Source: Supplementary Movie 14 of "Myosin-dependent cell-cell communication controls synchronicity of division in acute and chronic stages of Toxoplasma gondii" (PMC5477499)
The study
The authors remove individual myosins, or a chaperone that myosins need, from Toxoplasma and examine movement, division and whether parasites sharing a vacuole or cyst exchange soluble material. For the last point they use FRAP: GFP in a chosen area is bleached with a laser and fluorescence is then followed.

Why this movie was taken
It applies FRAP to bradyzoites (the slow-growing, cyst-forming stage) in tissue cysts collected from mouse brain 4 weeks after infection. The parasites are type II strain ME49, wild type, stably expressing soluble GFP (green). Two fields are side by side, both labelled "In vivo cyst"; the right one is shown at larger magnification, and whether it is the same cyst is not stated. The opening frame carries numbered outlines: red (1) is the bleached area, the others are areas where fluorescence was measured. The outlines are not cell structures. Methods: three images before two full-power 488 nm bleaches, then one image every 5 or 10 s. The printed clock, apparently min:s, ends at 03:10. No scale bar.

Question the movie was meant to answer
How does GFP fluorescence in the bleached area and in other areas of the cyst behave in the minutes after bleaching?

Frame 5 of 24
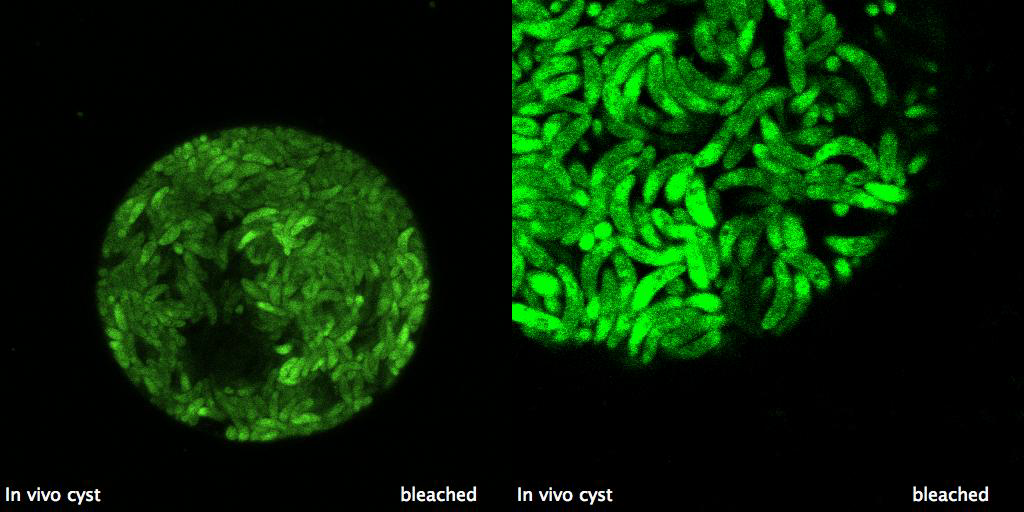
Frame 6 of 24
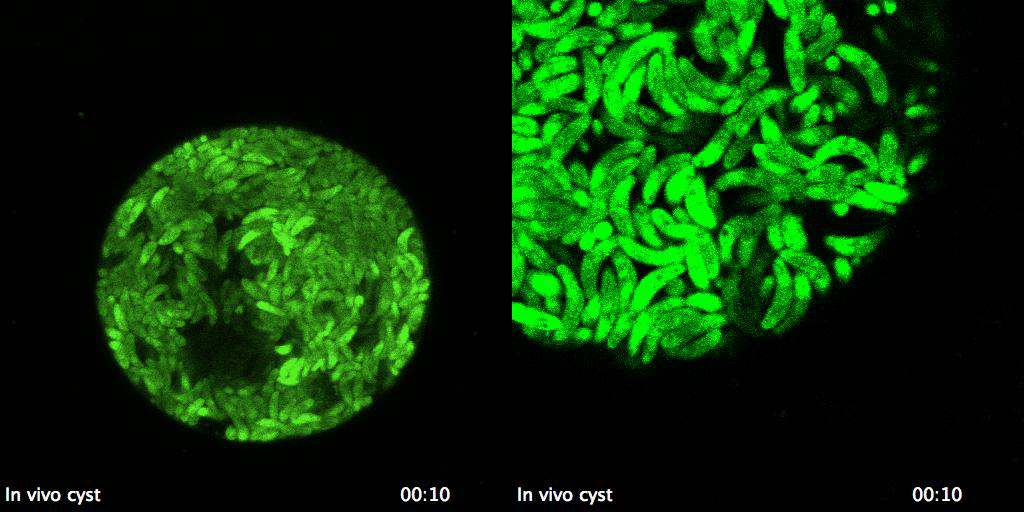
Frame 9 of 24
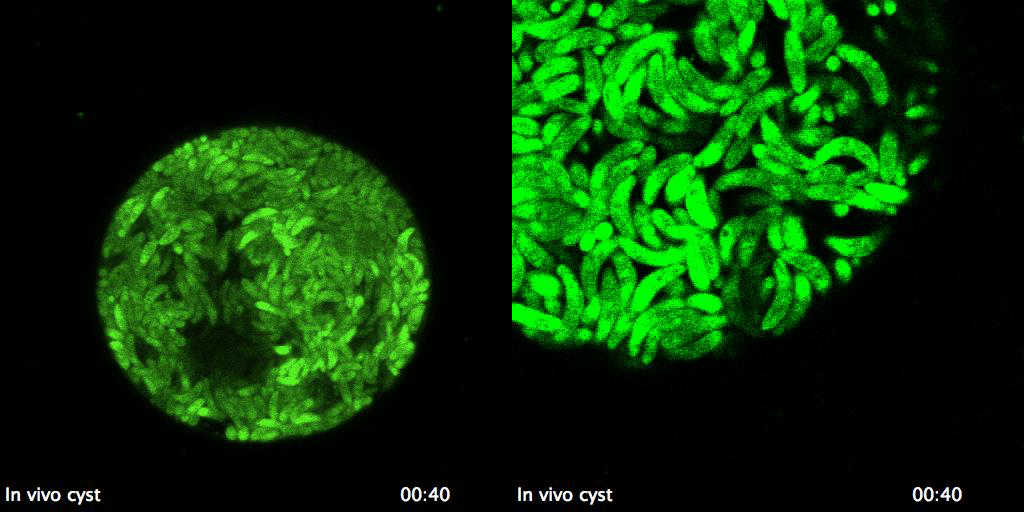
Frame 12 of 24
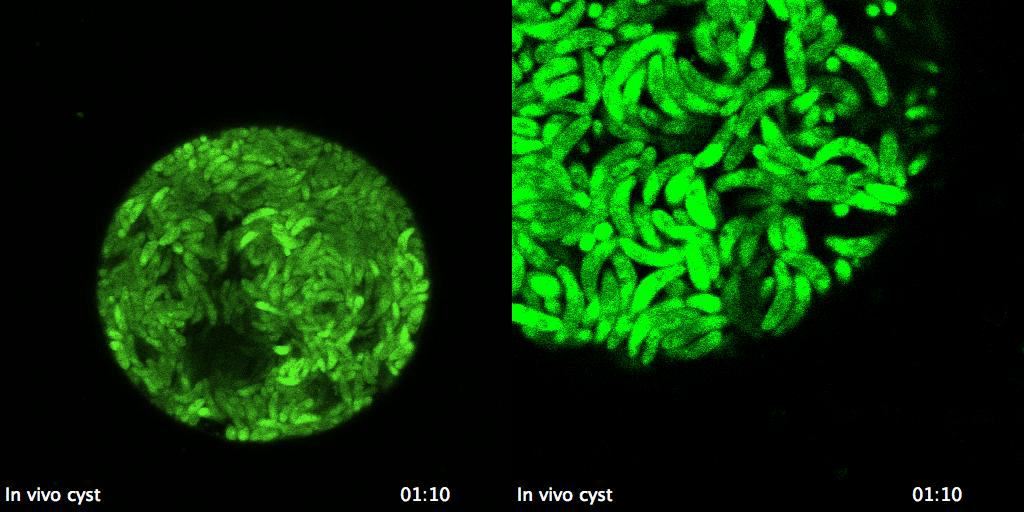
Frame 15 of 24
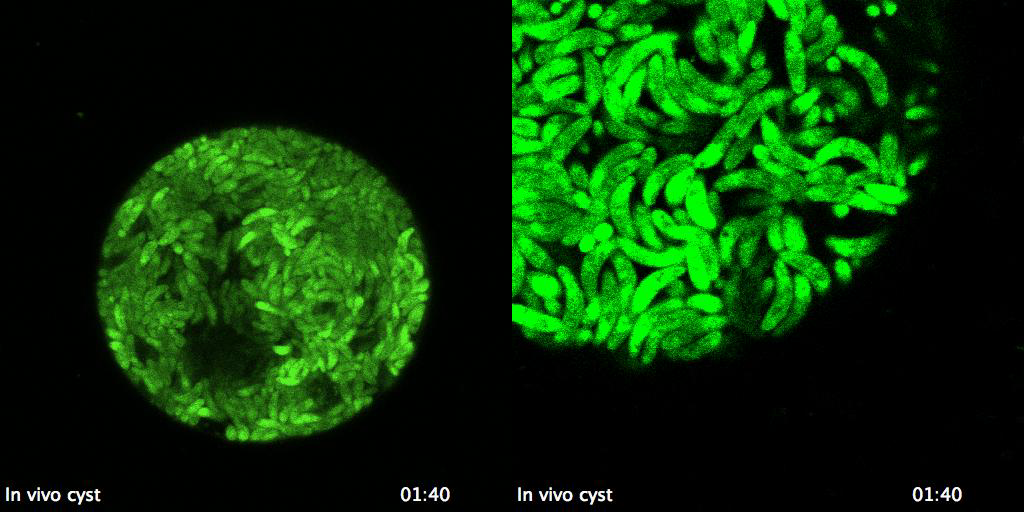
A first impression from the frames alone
Neither bleached target regains GFP, and no neighbour drains, for about three minutes. Seen: both targets stay dark from the bleach to 03:10. No front moves inward from the rim, and bordering parasites keep their level. Known: GFP crosses one cytosol within seconds, and tachyzoites joined through a residual body exchange soluble protein. Inference: these mature-cyst bradyzoites hold separate pools of soluble protein, so connections are lost, closed or never kept in the chronic stage. The magnified field is the stronger test because one cell was hit. Cells in the cluster could be joined to each other and all have been bleached together.

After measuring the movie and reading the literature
Bleached bradyzoites in brain cysts stay dark
In two filmed fields of mature Toxoplasma brain cysts, one bleached parasite and one bleached group of parasites did not regain green protein from their neighbours within three minutes, as the source paper already states and plots.

Toxoplasma tachyzoites in one vacuole share cytosol through a residual body, so a bleached cell refills within about a minute. The first reader saw that targets in brain cysts do not. I confirm this in 2 of 2 fields: one bleached cluster and one bleached cell. Whether the two fields are separate cysts is not stated. The paper reports it too.

The tests that could not be run come first. Three minutes cannot exclude slower exchange. A single plane cannot show partners above or below. Cells inside the cluster may be joined to each other. Nothing here tells whether a link was broken, closed or never formed.

The cluster settles at 0.26 of its starting signal and ends at 0.26; the single cell settles at 0.13 and ends at 0.13. Each third of the single cell stays dark.

Four measurements go against the wording. Both targets brighten in the first 10-20 s; distant unbleached parasites do too, so this is not refilling, and photoswitching of GFP is only inferred. Five of 12 nearby segments lose signal at the bleach itself, then do not converge with the target. One neighbour of the single cell falls by 7% over the recording, a significant slope; the target gains at most 1.4 units where about 4 would be expected from transfer. The left target creeps up relative to distant cells, because the distant cells fade.

The measure detects exchange where it exists. Recovery appears in 3 of 3 early bradyzoite panels (days 2, 4, 6) and 3 of 3 partly bleached wild-type tachyzoite panels; a day-2 partner drains from 148 to 100. There is none in 2 of 2 myosin-knockout panels, and only 0.03 or less of residual rise in 3 of 3 late in vitro panels once drift is corrected on days 8 and 10.

Separate pools of soluble GFP are therefore supported for the cell and the cluster measured. The wider statement about chronic cysts rests on the paper's replicates, 'at least in triplicates', 5-10 vacuoles each, which I did not see.

The source paper says that brain cysts 'showed no connection between bradyzoites even two by two'. Fig. 10d plots the left field with the same dip, step and plateau; Supplementary Fig. 9 shows pairwise exchange until day 6 and none on days 8-10. Passages read in two other FRAP papers concern tachyzoites. What remains is one unplotted single-cell trace that agrees with the published claim. Interest as a new finding is low.

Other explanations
1. Connected partners bleached together. For: 5 of 12 near segments lost signal at the bleach; cells out of plane are invisible in a single plane. Against: dimmed neighbours stay at 0.77-0.95 while the target stays near 0.13, without converging as the day-2 pair does. About 0.07 for the single cell; cannot be tested inside the cluster.
2. Slow leak from one neighbour. For: area 3 falls 7%, significantly. Against: target gain at most 1.4 units, below the roughly 4 expected; focus drift or bleaching fits, inferred. About 0.03.
3. Exchange slower than three minutes. Cannot be tested; recording ends at 03:10. Slope bounded near zero. About 0.05.
4. Immobile GFP. Against: a box much smaller than the cell darkened the whole arched cell. Below 0.03.
5. Laser damage shut a link. No direct test in cysts. Against: early bradyzoites and tachyzoites recover after full-power bleaching. About 0.03.
6. First 10-20 s step as partial exchange. Against: distant unbleached parasites also rise, to 1.15-1.29 of pre-bleach, which exchange with the target cannot do. GFP photoswitching is a known FRAP artefact.

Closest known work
Nearest: PMC5477499 (opened; the source): same movie, same conclusion. Left over: quantification of the unplotted single-cell field, one cell.
PMC6372287 (opened, passages): FRAP recovery in tachyzoites in about 1 min, lost without FRM3; passages read do not concern brain cysts.
PMC5375643 (opened, passages): actin-dependent exchange between tachyzoites; passages read do not concern brain cysts.
PMC4169462 (opened, passages): GFP photoswitching in FRAP, relevant to the early step only.
PMC6785269, PMC9613666, PMC6147133, PMC3828147, PMC12306163: search listings only, not opened.

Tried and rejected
Slow gain of left target relative to far cells: falling reference; raw flat. Day-10 rise (0.07 to 0.20) is mostly a 4.3 px shift, corrected 0.092; a small rise from 0.067 remains. Day-8 rise (0.032 to 0.088) is 0.063 after correction, also a small remainder. Fall of area 3: real in the pixels, but without matching target gain. Early step as exchange: distant parasites rise too. Not testable here: exchange after 03:10, links out of plane or inside the cluster, cause of the link's absence. Saturation: about 10% of right-field parasite pixels after the bleach, so small losses in bright distant cells could be hidden.

